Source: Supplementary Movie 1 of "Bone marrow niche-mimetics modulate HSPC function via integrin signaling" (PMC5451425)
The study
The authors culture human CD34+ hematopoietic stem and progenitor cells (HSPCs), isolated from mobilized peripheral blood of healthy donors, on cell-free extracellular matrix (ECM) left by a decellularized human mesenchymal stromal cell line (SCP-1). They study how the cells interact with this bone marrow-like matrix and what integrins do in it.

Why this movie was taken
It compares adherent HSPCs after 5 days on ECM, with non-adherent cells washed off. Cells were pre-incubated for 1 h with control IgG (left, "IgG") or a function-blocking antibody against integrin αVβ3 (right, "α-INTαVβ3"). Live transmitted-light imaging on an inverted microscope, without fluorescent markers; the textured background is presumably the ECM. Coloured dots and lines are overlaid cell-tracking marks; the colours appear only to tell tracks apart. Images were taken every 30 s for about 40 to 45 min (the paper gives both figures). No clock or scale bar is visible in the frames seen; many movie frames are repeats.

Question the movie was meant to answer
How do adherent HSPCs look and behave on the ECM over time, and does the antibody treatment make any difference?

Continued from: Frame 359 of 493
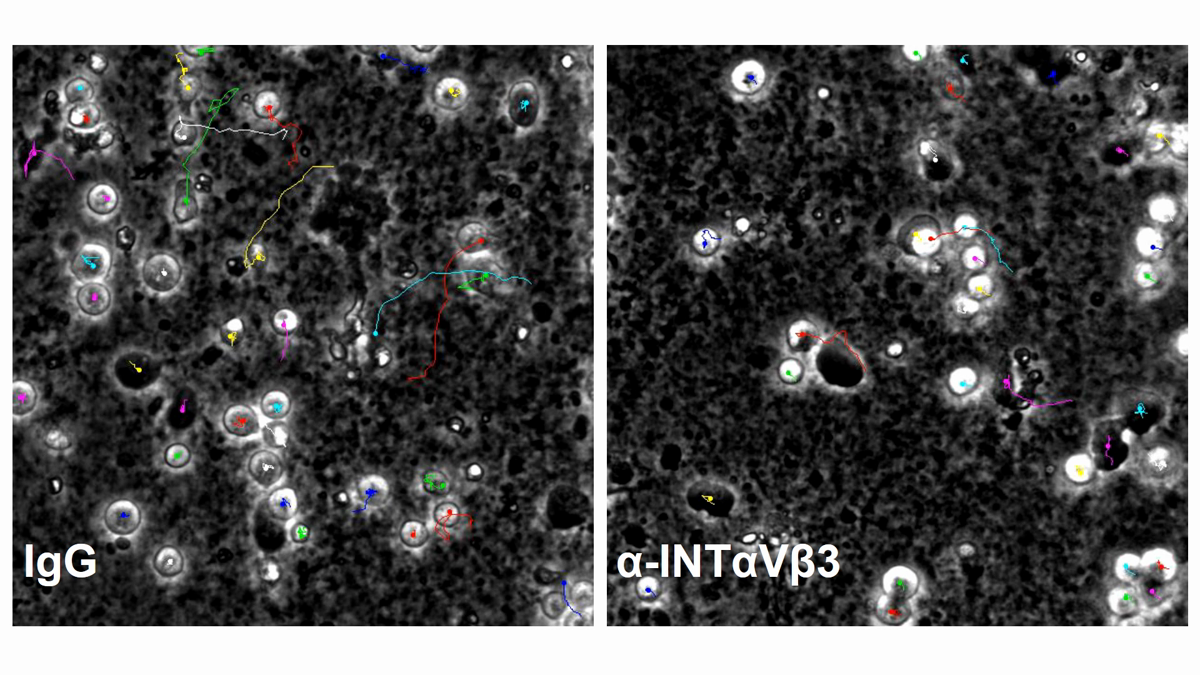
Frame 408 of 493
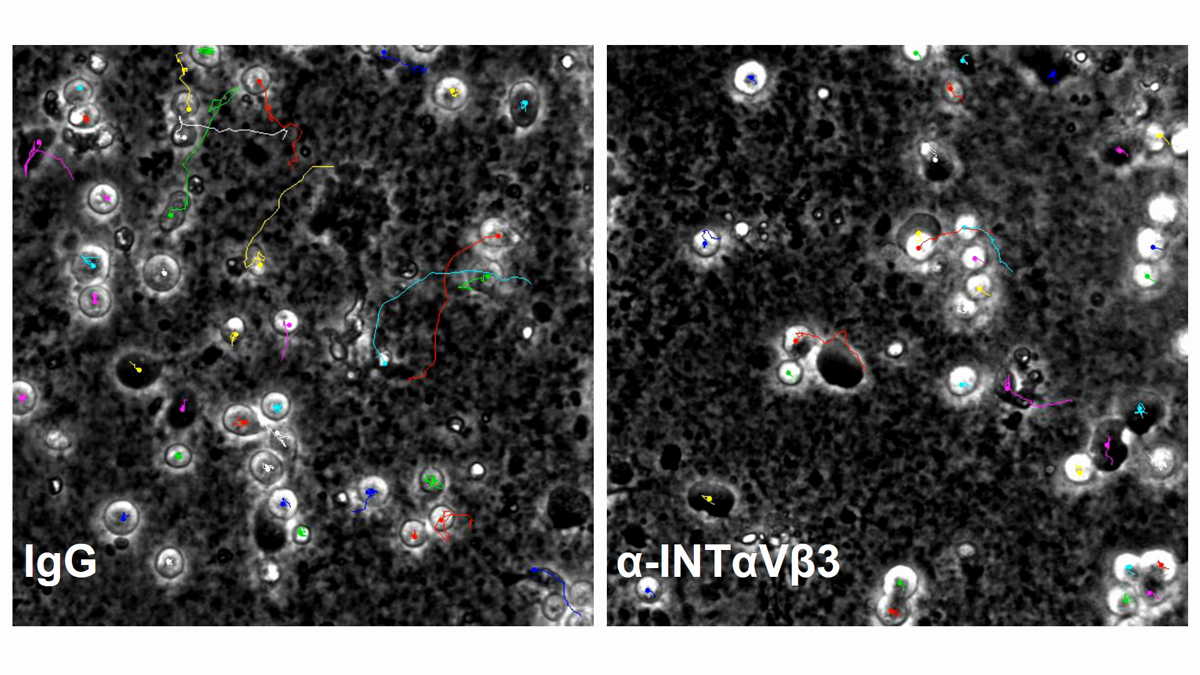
Control HSPCs keep trading roles on the matrix: over roughly four minutes, previously quiet cells set off while earlier long-distance crawlers shorten their steps. The round cell near the upper edge barely moves at first, then shifts by about its own diameter and turns paler, plausibly by spreading a hidden protrusion. The cell that had extended into view beside it comes down against the rounded leader. The low, dark cell at the bottom edge crawls about a diameter away from its group; its front forks midway, and one branch extends while the other disappears. The first passing cell creeps along the refractile bodies to their end, so it is following or skirting them rather than stopping, while the spindle narrows, bends and advances only slightly. The second passing cell slides a little farther from its anchored neighbour.

With αVβ3 blocked, the upper cluster cell shifts by roughly a third of its diameter across the dark spread cell, uncovering more of it. The tapered cell withdraws its process and becomes paler and more rounded at that end, and the other cells nearly hold position. Blockade thus still permits slow cell-over-cell movement, while longer runs remain mainly in the control.

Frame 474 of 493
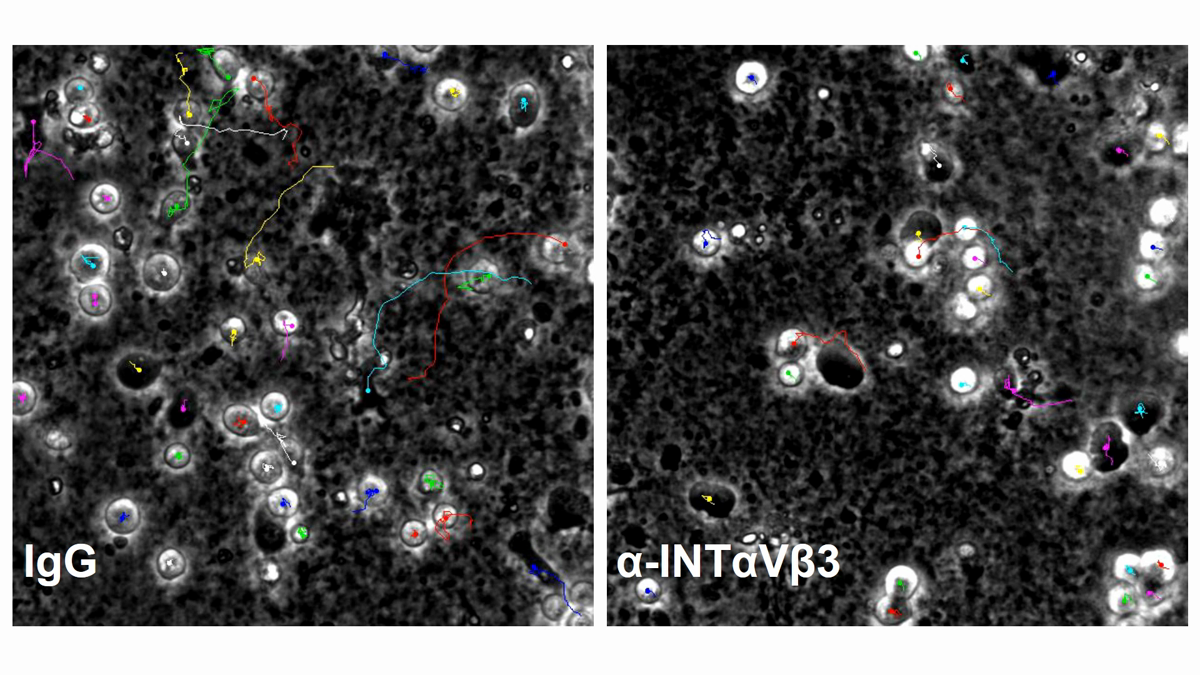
Sustained crawling continues among control HSPCs over roughly five and a half minutes. The second passing cell leaves its anchored neighbour by about two diameters. It holds back at first, then moves into open matrix, compacts and brightens midway, and becomes paler again as it advances. Renewed spreading after contraction is a likely cause. The neighbour stays put, so passing cells have not dragged it along.

The first passing cell emerges beyond the refractile bodies as a dark, narrow body and creeps away from them, its front broadening and dividing into two short prongs near the end. They were a detour rather than a destination. At the bottom edge, the dark control cell withdraws its earlier protrusion, becomes compact, then extends a broader one in a new direction with little net movement of its base. This is steering by replacing one protrusion with another. The spindle becomes shorter and broader, as if its run has ended.

With αVβ3 blocked, the upper cluster cell slides most of the way off the dark spread cell, and a dark, broad process appears on the side from which the tapered cell first came, probably a new protrusion of that cell. The dark cell wedged between two refractile ones becomes a smoother oval. Most other cells barely travel. Protrusion and shape change without much displacement fit weakened traction, though these cells may have been less motile from the start.

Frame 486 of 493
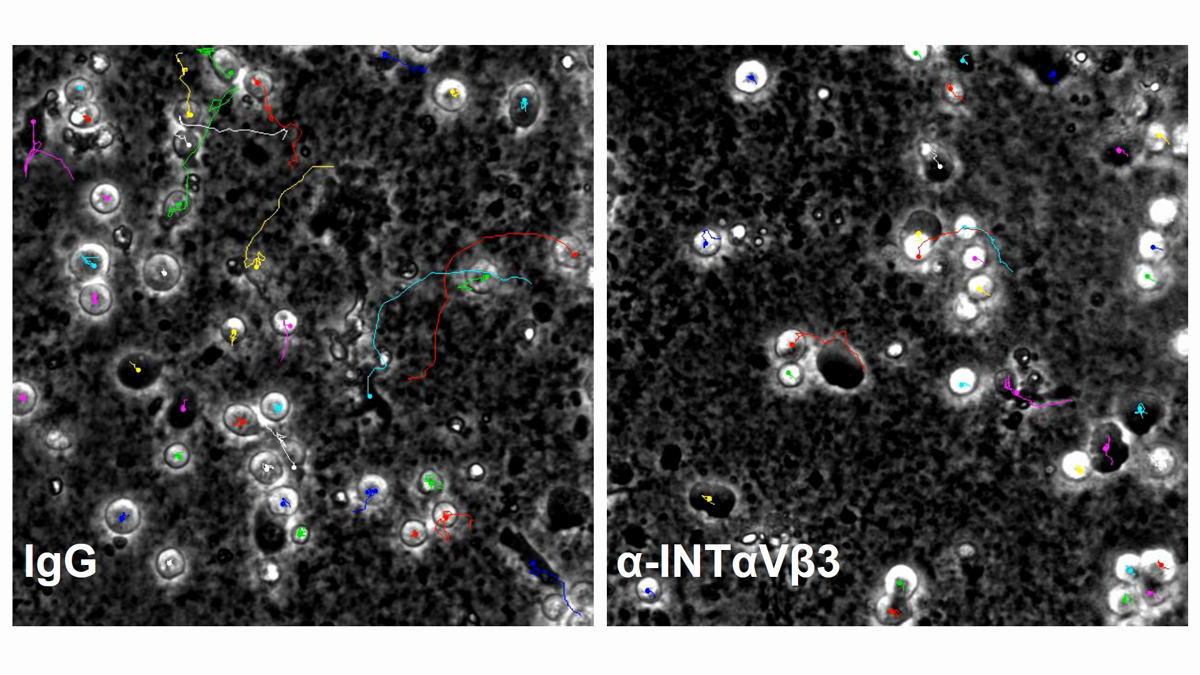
Control HSPCs are still extending and repositioning over roughly a minute. The first passing cell, now clear of the refractile bodies, advances only slightly, but the two prongs of its low, dark front lengthen unequally: one stays thin while the other grows into a broad, curved arm. Competing actin-driven protrusions are probably being resolved in favour of one, as in the two earlier forked control cells. At the bottom edge, the dark cell's narrow middle fills out into a longer, straighter body and its centre edges forward. This fits an anchored protrusion, with the cell body probably now flowing into it. The second passing cell continues by about half a diameter, curving along its path.

With αVβ3 blocked, the upper cluster cell slips back by about a quarter of its diameter over the dark spread cell, which looks paler, perhaps because the two overlap more. Its movement is therefore back and forth rather than a steady run. The translocated and tapered cells stay put. So brief a lull adds little to the treatment comparison.

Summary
Human HSPCs hold on to the marrow-like matrix and to one another. A minority also crawl, probably by actin-driven protrusion coupled to rear contraction. Times are estimated by counting the distinct images at 30 s each, about 40 min in all.

At the start, both conditions contain round, refractile cells and dark, spread or elongated ones. By about 7 min (frame 80), several elongated control cells are travelling, while the tapered cell under αVβ3 blockade has advanced a shorter way to an irregular structure. By about 17 min (frame 201), one control cell has passed a neighbour that stays anchored, probably underneath it. The once-forked cell has stalled and compacted. The tapered blocked cell creeps slowly in among the bodies of its obstacle, and a large spread blocked cell has drawn in its corner and become a smooth oval.

By about 30 min (frame 359), a second control cell is passing the same neighbour. With αVβ3 blocked, a cluster cell has moved over a dark spread cell and another cell has left a large spread cell's edge. By about 40 min (frame 486), control cells are still extending and travelling, while most blocked cells remain near their starting places, though the tapered one has probably put out and withdrawn processes around its obstacle. Many control cells also hardly moved, so motility is patchy and intermittent.

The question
The movie answers partly. Adherent HSPCs are a mixture of round and spread cells; most stay local, while some reshape, crawl, pause and restart. αVβ3 blockade does not visibly abolish attachment, spreading or all movement. It does accompany fewer and shorter runs. With field drift removed, at least 14 of 35 control cells that could be followed strayed by about a cell diameter or more, against 4 of 29 blocked cells; the longest displacements were six to seven diameters in the control and just over two in the blocked field. This is consistent with αVβ3 supporting sustained migration. Other receptors probably maintain adhesion: α4β1 and α5β1 on hematopoietic stem cells also bind fibronectin [PMC7765895]. However, each condition is one field, starting cell states differ, and I saw no pre-treatment record. Causation and effect size need replicate fields and quantified tracks.

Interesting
1. Control cells may squeeze under anchored neighbours. The first passage (frames 111–201) included loss and recovery of the neighbour's refractile outline. This could help HSPCs move through crowded niches. Confidence is moderate for passage beneath, and lower for the second passage, which looked more like sliding alongside. Confocal imaging of differently labelled cells would resolve their heights.

2. Shape does not reliably predict motility. Some round cells travelled, several dark spread cells stayed put, and the once-forked runner became stationary and compact. Cells may switch adhesion states rather than form fixed classes. I am confident of the mismatch, but unsure of the mechanism. Longer tracking with actin reporters and contact imaging, with ROCK or Arp2/3 inhibition, could test it.

3. Under αVβ3 blockade, the travelling cells moved mostly along other cells. One cluster cell moved over a spread cell and another followed into its vacated space (frames 201–359), and a third crossed and left a large spread cell (frames 20–298). The tapered cell crossed bare matrix only briefly before meeting its obstacle, whereas several control cells made long runs over open matrix. Cell–cell receptors or remaining integrins could provide traction when grip on matrix is weakened. The movements are clear, but so few cells could do this by chance, and active pulling is uncertain. Blocking β1 or β2 integrins, alone and with αVβ3, could test this.

